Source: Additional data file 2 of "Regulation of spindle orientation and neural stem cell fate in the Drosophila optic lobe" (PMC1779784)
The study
The authors use molecular markers, marked clones, live imaging and forced changes of spindle orientation to study the progenitor cells of the Drosophila larval optic lobe, how they divide, and how division axis relates to cell identity.

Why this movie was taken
It is one of several live recordings of progenitor divisions in the outer proliferation centre (OPC) of the optic lobe; this one follows a medial OPC neuroblast (neural stem cell). The brain was dissected from a late third-instar larva and kept in culture medium on a coverslip. No experimental perturbation is described. The driver GAL4 c855a expresses two reporters in OPC progenitors: Pon-GFP (green), a tagged Partner of Numb protein that can be followed at the cell cortex, and H2B-mRFP1 (red), a histone marking chromatin. Single panel, confocal microscope, 40x objective; 45 frames, printed clock from 0 to about 41 min (about 56 s per frame if evenly spaced). Scale bar 10 µm. The caption does not give the orientation of the view or the position of the neuroblast.

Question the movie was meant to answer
How does an OPC neuroblast divide, and how is Pon-GFP distributed before, during and after the division?

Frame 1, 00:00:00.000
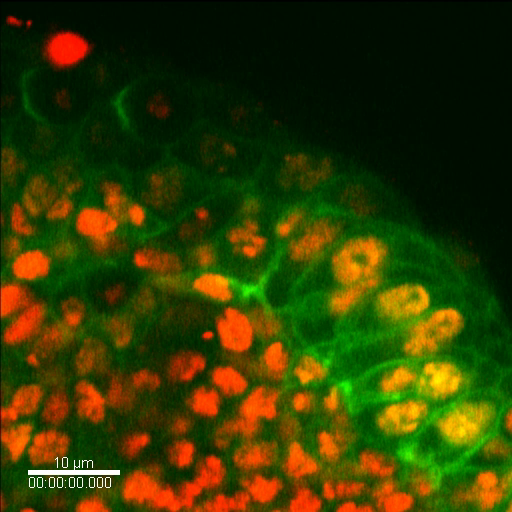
The larval optic lobe holds two kinds of progenitor in the OPC. Laterally lies a columnar neuroepithelium, whose cells are known to expand the pool by symmetric division; toward the medial edge, epithelial cells become neuroblasts, which bud off smaller ganglion mother cells that produce medulla neurons. In dividing neuroblasts, apical aPKC is known to drive Pon and its partner Numb to the opposite, basal cortex, and a spindle aligned with that axis delivers them to the smaller daughter. The movie tests whether a medial OPC neuroblast does this, with Pon-GFP reporting cortical polarity and H2B-mRFP1 the chromosomes.

Both progenitor states appear to be present. Tightly packed, elongated cells with large oval interphase nuclei look like the neuroepithelium; Pon-GFP outlines them and is strongest near their deep ends. Farther along the brain surface, two large, round cells, probably neuroblasts, already confine Pon-GFP to a crescent on one side, and their H2B signal is a small, faint clump. This suggests they have entered mitosis, although one frame cannot fix the stage. Their weak reporter levels may reflect lower driver activity. The many small nuclei beneath are probably ganglion mother cells and neurons, carrying H2B-mRFP1 inherited from progenitors.

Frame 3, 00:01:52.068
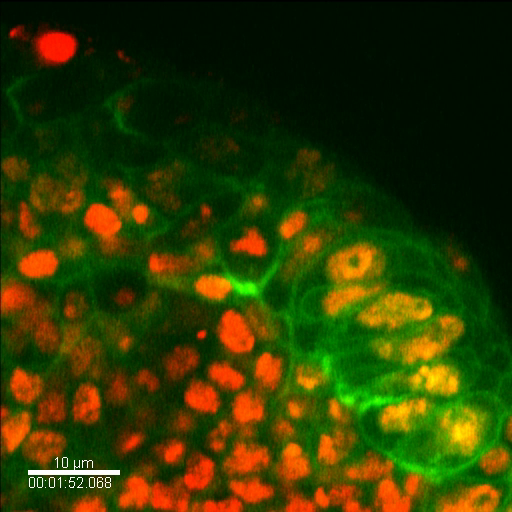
Both large surface neuroblasts have gone on into division, and the one nearer the neuroepithelium is clearly in anaphase. Its single H2B clump splits into two within a minute, and by now the sets are about 6.5 µm apart, one right against the Pon-GFP crescent and the other deep in the cell body. The spindle is therefore aligned with the polarity axis, so the daughter cut off at the crescent should inherit most of the Pon. Its partner has lengthened too and has chromatin near its crescent, but the second set is too faint to confirm. The single clumps at time zero were thus probably metaphase chromosomes. Both axes run roughly along the brain surface rather than inward.

At the medial edge of the neuroepithelium, another cell is entering mitosis: its scattered chromatin clumps have gathered into a compact, irregular mass, suggesting prometaphase. Pon-GFP now forms a cup along its rounded deep cortex, brightest at the base. Some of that bright signal was there at the start, so neighbouring membranes may contribute.

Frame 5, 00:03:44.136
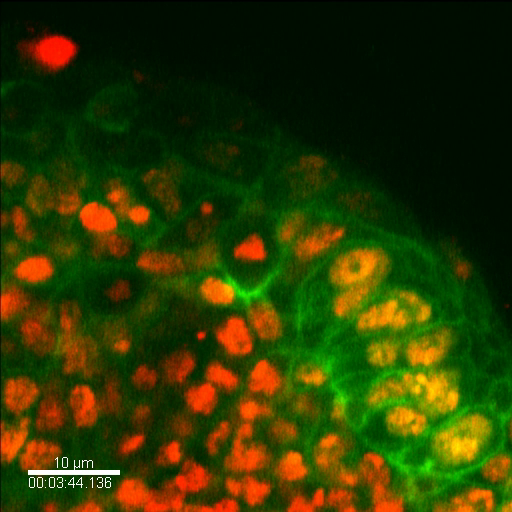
The surface neuroblast that was in anaphase appears to have cut off its small daughter. The Pon-GFP crescent, still open a minute ago, now curves around a cell about 5 µm across with a faint chromatin clump inside. The rest of the former mother has little Pon-GFP, so the smaller cell, probably a ganglion mother cell, has taken most of it, as the spindle alignment predicted. Its partner also leaves a small rounded Pon-GFP outline where its crescent was, probably the same outcome, though it is cut by the field edge.

The medial cell beside the neuroepithelium is still in mitosis. Its chromosomes have drawn into a tighter mass at the centre, consistent with congression toward metaphase, and Pon-GFP lines a smoother basal cup while the apical cortex stays nearly bare. The basal cup thus precedes chromosome separation, and if the spindle follows it, this cell should divide inward rather than along the surface.

The neuroepithelial nuclei shift but none clearly divides; focal drift may contribute.

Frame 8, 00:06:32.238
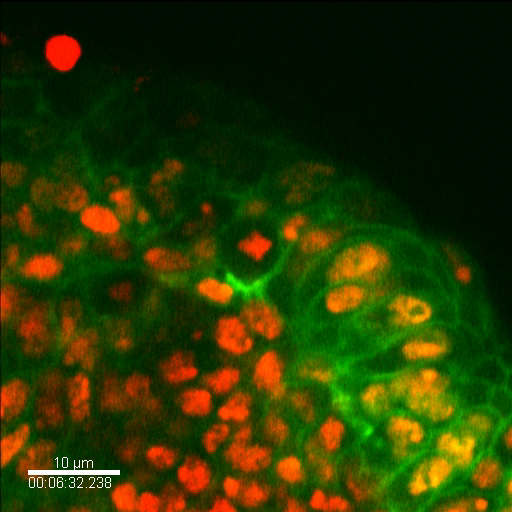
The medial neuroblast is still held between prometaphase and metaphase, about three minutes after its chromosomes had already gathered centrally. Its H2B mass keeps changing outline, from a compact wedge to a lobed clump, then briefly a bar roughly parallel to the base of the Pon-GFP cup, and now a ragged diamond. Chromosomes still making attachments, or a plate and spindle rocking or rotating, would both explain this; spindle microtubules are unlabelled. The spindle checkpoint is probably delaying anaphase until all kinetochores are attached. The bar would fit a spindle pointing inward at the cup, but it did not last, so the axis is not yet settled.

Polarity is steadier than the chromosomes: Pon-GFP remains strongest on the deep cortex throughout, as expected if its basal anchoring is actively maintained.

The Pon-GFP outline of the presumed new ganglion mother cell has faded. Pon may be leaving its cortex after division, but neighbouring nuclei also changed, so a focal shift could explain it.

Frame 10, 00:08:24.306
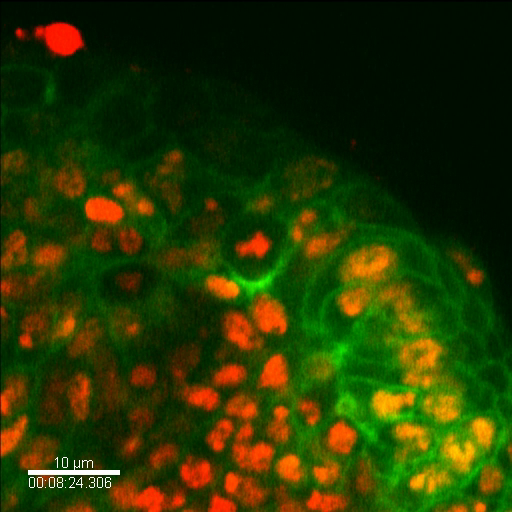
The medial neuroblast remains in mitosis with its chromosomes unseparated, so anaphase is still being held back, now at least four and a half minutes after they gathered at the cell centre. The H2B mass goes from a ragged diamond, through a compact wedge, to a lobed bar lying roughly across the apical-basal axis. That is how a metaphase plate would look if the spindle pointed at the Pon-GFP cup, but a similar bar broke up earlier, and the lumpy outline suggests some chromosomes are not yet aligned.

The Pon-GFP crescent has changed shape: the jagged, pointed patch at the base has smoothed into an even arc. Rounding of the cell, Pon spreading along the cortex, or a slightly different focal plane could each explain this. Pon-GFP stays basal while the chromosomes rearrange, supporting the earlier view that polarity is held independently of plate position.

The neuroepithelial nuclei reshuffle without a clear division, probably through tissue movement or focal drift.

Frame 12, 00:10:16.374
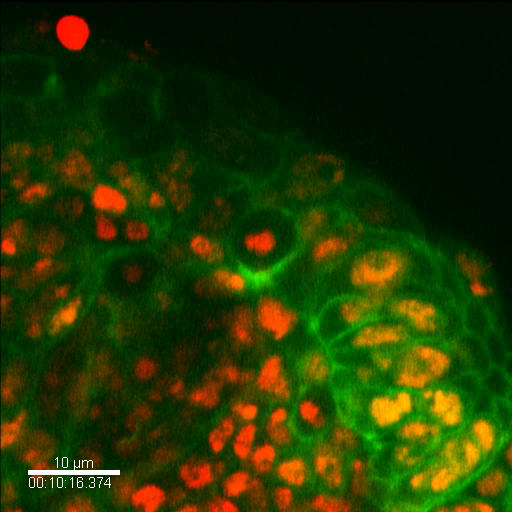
The medial neuroblast is still holding its chromosomes together, now about six and a half minutes after they gathered centrally. The lobed H2B bar has kept its position across the apical-basal axis for some two minutes and drawn into a shorter, more compact block. This persistence strengthens the case for a plate with its spindle pointing at the Pon-GFP cup, though late congression or rocking could give the same shape and only anaphase will settle the axis.

Pon-GFP stays concentrated basally, with a faint outline around the apical side. The basal patch has become pointed and thick again, so the smoothing I noted earlier was probably a passing change in cell shape or focal plane, not lasting spread of Pon.

Just beneath the neuroepithelium, a smaller cell about 6 µm across now shows compact chromatin in a clear cytoplasm, ringed by Pon-GFP. It may be entering mitosis, perhaps as a ganglion mother cell or small neuroblast, but it may partly have moved into focus.

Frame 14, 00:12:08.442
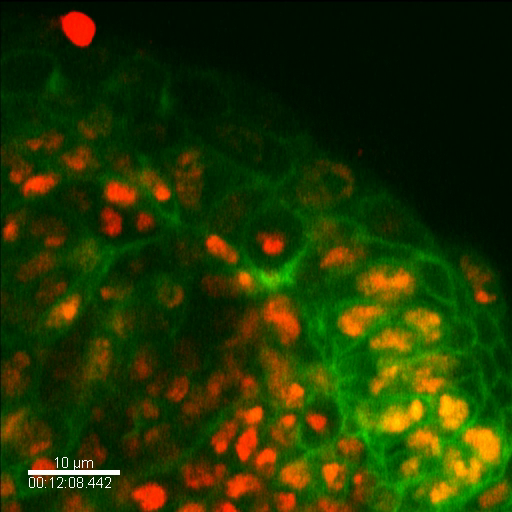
The medial neuroblast has still not started anaphase, now about eight and a half minutes after its chromosomes gathered. H2B remains a single central mass, but the lobed bar has become a wedge and then a short block with a dimmer shoulder on one side. This weakens my case for a settled plate lying across the apical-basal axis. The plate may be rocking or tilting out of the optical section, or some chromosomes may still be congressing. The wait fits continued checkpoint restraint; with no spindle or checkpoint marker, that remains an inference.

Pon-GFP still lines the basal cortex beneath the shifting chromosomes. The crescent looks broader and less intense at its tip, but similar changes have come and gone, so I do not read this as Pon release.

The smaller cell under the neuroepithelium keeps compact, unseparated chromatin in clear cytoplasm, making mitosis more likely. Its Pon-GFP outline is patchier and shows no convincing crescent. The neuroepithelial nuclei change appearance together, probably through tissue or focal drift.

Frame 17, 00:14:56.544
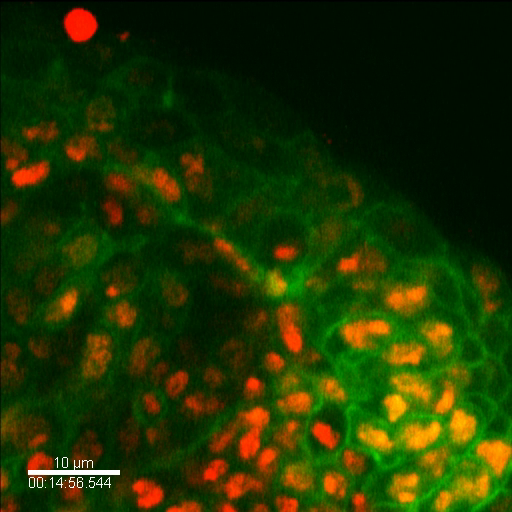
The medial neuroblast still has not separated its chromosomes, about eleven minutes after they gathered centrally. The broad wedge has narrowed to a thin, smooth bar, roughly 2.5 µm long, lying across the apical-basal axis above the Pon-GFP patch. This is the most plate-like shape so far, but it is weak evidence for a settled spindle pointing at the basal cortex: the H2B in view has halved in two minutes while the tissue drifts, so the section may simply be grazing the edge of the chromosomes. I see no second chromatin set apically, so this is probably metaphase rather than anaphase. Pon-GFP remains basal, but its arms up the sides have faded into a dimmer, pointed patch, which the same drift could cause without Pon leaving the cortex.

The smaller cell beneath the neuroepithelium now looks convincingly mitotic: its chromatin has become a longer oblique bar in clear cytoplasm, as expected of a plate seen edge-on. Pon-GFP outlines both its sides without a clear crescent, so its type of division remains open.

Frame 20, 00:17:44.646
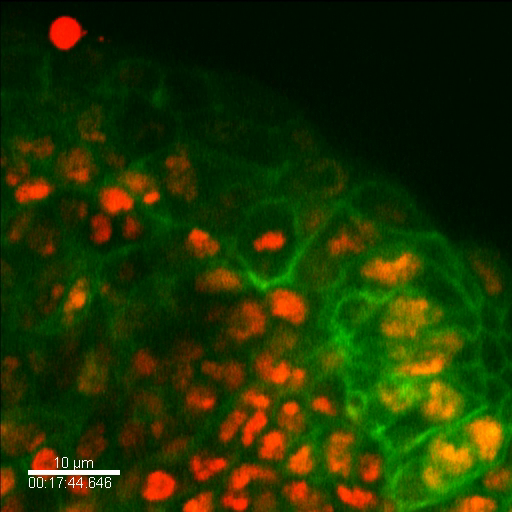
The medial neuroblast is still in metaphase, about fourteen minutes after its chromosomes gathered, and the plate now looks settled. H2B has stayed a single bar across the apical-basal axis for nearly three minutes, tilting only slightly and now a little over 3 µm long. This is the steadiest evidence yet for a spindle pointing at the basal cortex, though anaphase must confirm it.

Pon-GFP again forms a sharp basal cup with arms rising up the sides, and a faint outline closes the apical end. The earlier fading therefore probably came from the optical section; Pon had not left the cortex. Polarity has outlasted all the plate's rearrangements, as expected if apical aPKC keeps excluding Pon until division.

The smaller mitotic cell beneath the neuroepithelium shrinks out of view without visible anaphase, so its outcome is unknown. The Pon-GFP-rich deep border of the neuroepithelium briefly sharpens into a continuous line, then breaks up as nuclei change together, which suggests a shifting section more than remodelling.

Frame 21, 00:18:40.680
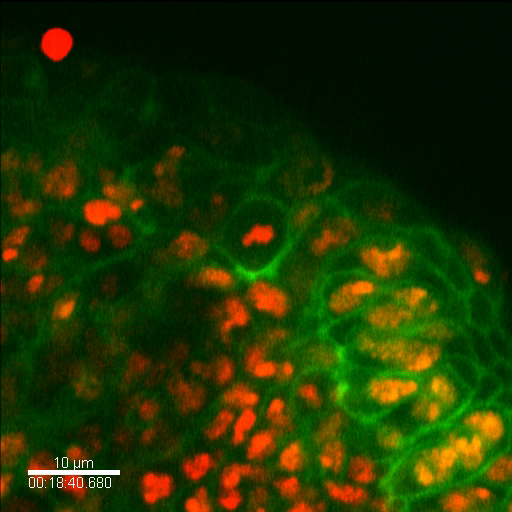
The medial neuroblast is still in metaphase, about fifteen minutes after its chromosomes gathered. H2B remains one bar about 3.5 µm long above the basal cup, with lumpier edges and a slight tilt but no second chromatin set. A small tilt without separation fits a spindle rocking about a roughly apical-basal axis, and the checkpoint is probably still restraining anaphase. Pon-GFP stays concentrated at the base, while the fainter outline now traces a rounder apical cortex, so the cell keeps its polarity as it waits.

In the neuroepithelium, elongated nuclei and cell borders come into view together as the whole tissue shifts, so this is better explained by a new optical section than by nuclear migration or division. In this section Pon-GFP is again brightest in patches along the deep ends of these interphase cells. Deep enrichment alone therefore does not mark asymmetric division. Nor does a cup around condensed chromosomes: in another recording from this study, a mitotic neuroepithelial cell also holds a basal Pon-GFP cup, then separates its chromosomes along the surface and shares it. Whether the medial neuroblast divides unequally therefore depends on its spindle direction.

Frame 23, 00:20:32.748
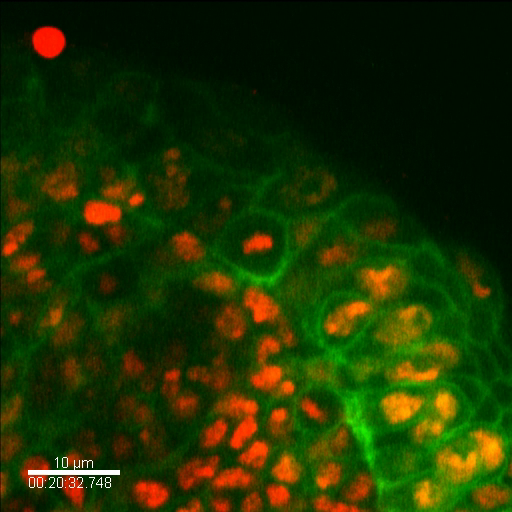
The medial neuroblast is still in metaphase, now nearly seventeen minutes after its chromosomes gathered. Its H2B bar has become smoother and more compact, about 3 µm long, with almost the same slight tilt, so the spindle axis looks largely settled. With the plate this tidy, the checkpoint may be waiting on a few unsatisfied kinetochores, or the cultured cell may simply be progressing slowly. Pon-GFP has gone from a pointed patch to a smooth basal arc, a shape change seen before, and remains strongest opposite the apical cortex.

The smaller cell beneath the neuroepithelium, which I had lost, probably returns: a mitotic cell in the same place shows an oblique, unseparated bar in clear cytoplasm, so it too is probably in metaphase. Pon-GFP first rings it thinly. The bright band then appearing beside it runs well past the cell along the neuroepithelium's deep border, so it is not good evidence of a crescent; a shifted section probably exposed it.

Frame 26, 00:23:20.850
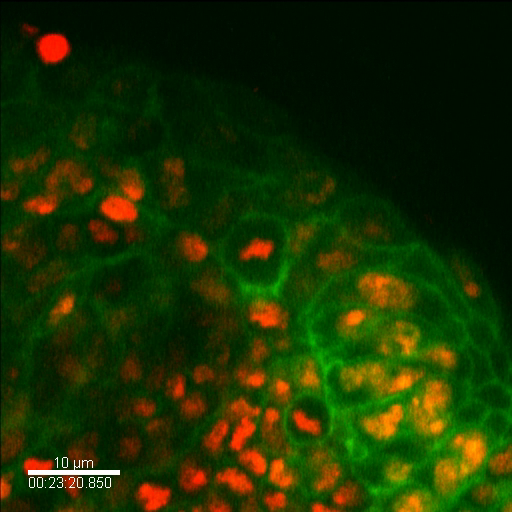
The medial neuroblast is still in metaphase, almost twenty minutes after its chromosomes gathered. Its H2B plate goes from compact to lumpy-edged and about 3.5 µm long, but keeps nearly the same slight tilt and never splits, so the spindle probably holds its roughly apical-basal axis with only minor rocking. Pon-GFP stays concentrated on the basal cortex, still about twice as bright as the thin apical outline, while the cup becomes flatter and squarer at its base, another passing shape change; neighbours pressing on the rounded cell could cause it. Other wild-type larval neuroblasts leave mitosis about 6 to 7 min after nuclear envelope breakdown (PMC4660220), so this metaphase is unusually long. Slow checkpoint satisfaction, culture or imaging stress could each be responsible.

The smaller cell beneath the neuroepithelium is now well in view and also in metaphase, with one oblique plate in clear cytoplasm. A thin, fairly even ring of Pon-GFP surrounds it once the bright band alongside has gone, which supports my view that the band belonged to the neuroepithelium. Such a cell may be a ganglion mother cell with little cortical polarity, though a crescent above or below the section would be missed.

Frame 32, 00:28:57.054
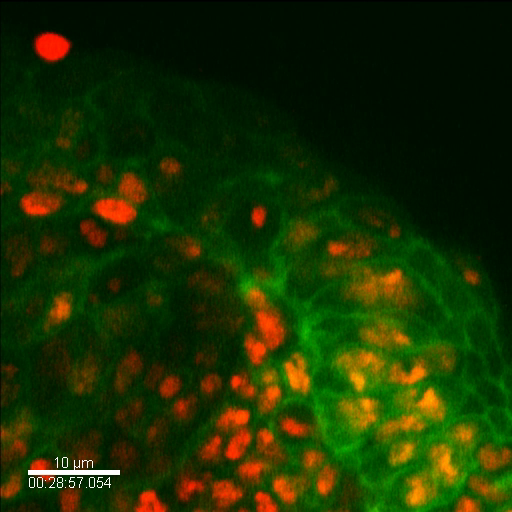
The medial neuroblast has finally entered anaphase, about 23 minutes after its chromosomes gathered, so the checkpoint was probably satisfied and cohesin cleaved. Its plate first thickens into a compact block, then within a minute splits into apical and basal chromatin sets. These move from about 2 µm to 6.5 µm apart in roughly two more minutes: a long wait, then a fast separation. This settles the axis I left open: the spindle points inward at the Pon-GFP cup, unlike the first surface neuroblast.

Pon-GFP stays basal throughout, and its cup narrows into a funnel around the basal set. The future small daughter is thus positioned to receive most of it, while the larger apical part keeps little. The narrowing suggests a furrow forming off-centre, but I cannot see a completed cut. The basal chromatin is faint, probably partly outside the section.

The smaller cell beneath the neuroepithelium dims and returns with one unseparated plate, so it remains in metaphase.

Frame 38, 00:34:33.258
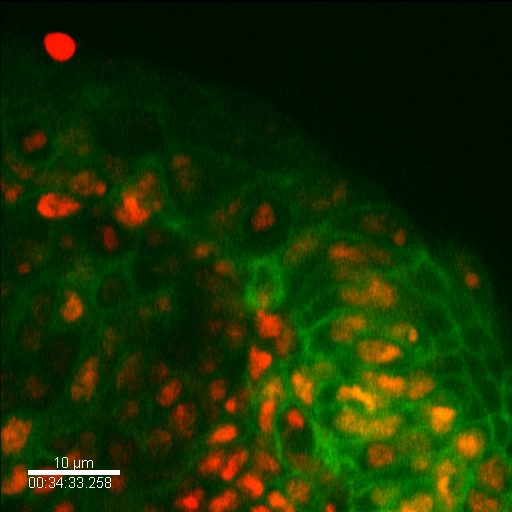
The medial neuroblast has finished furrowing and is returning to interphase, so the inward spindle has produced a clearly unequal division. Its basal funnel of Pon-GFP stays open for nearly three minutes, then closes into a ring, complete by about 32:40, around a daughter 4 to 5 µm across. Faint H2B signal lies at the daughter's base, though a nucleus just beneath the cup may contribute. This daughter, probably a ganglion mother cell, takes most of the Pon, while the larger apical cell keeps only a weak outline. The apical chromatin swells from a compact clump to a dimmer nucleus about 3 µm long, as expected during decondensation. Abscission itself cannot be seen.

The smaller cell beneath the neuroepithelium also enters anaphase. Its plate thickens, lengthens across its former orientation, and by 33:37 has split into two sets about 3 µm apart along the neuroepithelium's deep border. The cell lengthens along the same axis, but the second set then becomes too faint to follow. Pon-GFP runs along both sides without a crescent, which favours a more symmetric division, probably of a ganglion mother cell, though its identity is unmarked.

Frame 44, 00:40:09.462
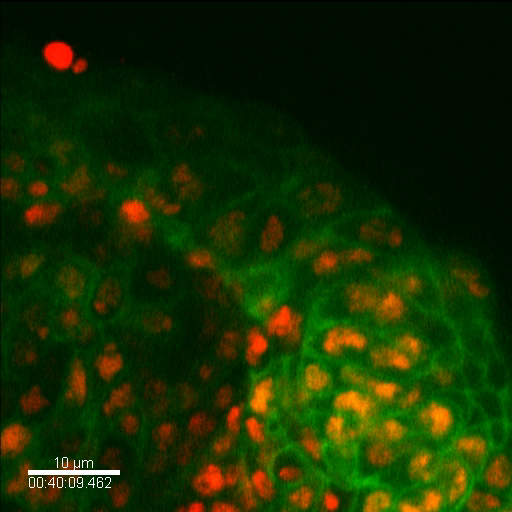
The medial neuroblast and its small daughter are settling into interphase, about thirteen minutes after anaphase began. The apical neuroblast nucleus goes from about 3 to 4 µm long and turns dimmer and more spindle-shaped, as expected while chromatin decondenses and the nucleus swells. No new Pon-GFP crescent forms in this cell, which fits polarity being rebuilt only at the next mitosis.

In the daughter, a small diffuse patch of H2B, probably its nucleus, sits at the base. Pon-GFP softens from a sharp ring into a hazier patch at the base and an arc facing the neuroblast, averaging about twice its sister's level. Pon is probably leaving the cortex for the cytoplasm as mitotic anchoring ends, but tissue drift could also blur the outline. The unequal inheritance therefore outlasts the division.

The smaller cell beneath the neuroepithelium is lost within about three minutes of separating its chromatin, so neither its furrow nor its daughters can be followed. The curved, bright neuroepithelial nuclei probably reflect chromatin around an unlabelled nucleolus; none separates into two sets.

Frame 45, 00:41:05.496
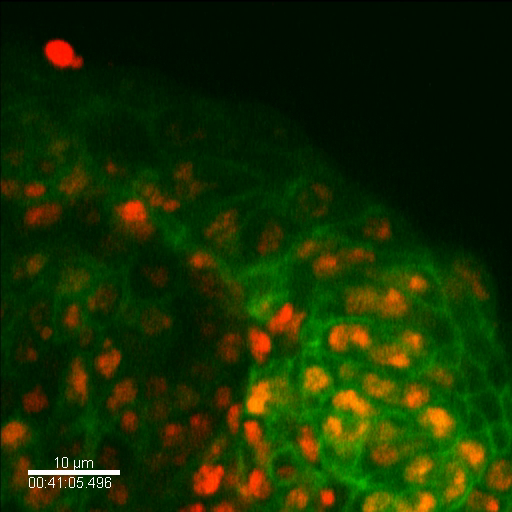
The medial neuroblast and its small basal daughter continue in early interphase, about fourteen minutes after anaphase began, with little further change. The neuroblast nucleus is dimmer and slightly rounder; because its H2B in view drops by about a third in one minute, a small focal shift is likelier than further decondensation. Pon-GFP remains a hazy patch over the daughter and is weak around the neuroblast, with no new crescent. The unequal share therefore persists even as the sharp cortical ring is lost, probably because mitotic anchoring has ended.

In the neuroepithelium, one curved nucleus now looks two-lobed, but its lobes stay joined and its chromatin is not compacted into separate sets, so I do not read this as division. A neighbour's H2B signal more nearly encircles a dark centre, consistent with an unlabelled nucleolus.

For this neuroblast, then, the sequence is complete: basal Pon before anaphase, an inward spindle, and a smaller daughter that inherits most of the Pon. The daughters' fates are not shown.

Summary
OPC neuroblasts polarise their cortex, align the spindle with that polarity, and give most of their Pon to a smaller daughter. Apical aPKC is known to keep Pon and Numb off the apical cortex (PMC5821850), but it is unlabelled here. At 0 min, two surface neuroblasts already held Pon-GFP crescents. One separated its chromosomes toward its crescent by 1:52 and had apparently cut off a small Pon-rich daughter by 3:44.

The medial neuroblast, already entering mitosis by 1:52, gathered its chromosomes by 3:44 above a basal Pon-GFP cup. Its H2B mass shifted shape until about 15 min, then stayed a fairly steady plate, while Pon remained basal. Anaphase began at about 26 to 27 min, pointing inward, and chromatin sets were 6.5 µm apart by 28:57. A Pon-GFP ring closed around a 4 to 5 µm basal daughter by about 32:40. By 41 min the neuroblast's chromatin had decondensed, and Pon-GFP was hazy but still concentrated over the daughter. Interphase neuroepithelial cells also kept Pon-GFP along their deep ends; none clearly divided.

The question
The movie answers this clearly for the medial neuroblast: it divides unequally, along an inward apical-basal axis. Before division, Pon-GFP forms a basal cup beneath unseparated chromosomes (8:24, 17:44, 23:20). During anaphase and furrowing, Pon-GFP stays basal and narrows around the basal chromatin (28:57), then closes into a ring around the small daughter (seen at 34:33). Afterwards it blurs, but remains stronger there than in the neuroblast (41:05). The cup alone does not predict this outcome: in another recording from this study, a mitotic neuroepithelial cell also holds a basal cup but divides along the surface and shares it, so spindle direction matters. The answer is partial for OPC neuroblasts in general, because only one complete division is followed. The start of Pon localisation, abscission and daughter fates are not shown, and section shifts limit judgement of Pon release.

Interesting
1. The medial neuroblast waited about 23 minutes between gathering its chromosomes and anaphase, whereas other wild-type larval neuroblasts leave mitosis about 6 to 7 min after nuclear envelope breakdown (PMC4660220). The spindle checkpoint may have been restraining it, or culture and imaging stress may have slowed it. I am confident of the wait, not its cause. Imaging kinetochores and Mad2 under lower light, and in checkpoint mutants, would test this.

2. The surface neuroblast divided roughly along the brain surface, whereas the medial one divided inward. Contact with neighbours or the neuroepithelium may set polarity direction, or the brain's curvature may mislead in one section. My confidence is moderate to low. Three-dimensional imaging with spindle and aPKC markers, plus ablation of neighbours, would help.

3. A smaller cell beneath the neuroepithelium separated its chromatin by 33:37, parallel to that tissue's deep border, without a visible Pon-GFP crescent. It could be a ganglion mother cell dividing more equally. I am fairly sure of anaphase, unsure of identity and symmetry. Prospero and Deadpan staining, with volumetric tracking of both daughters, would test this.

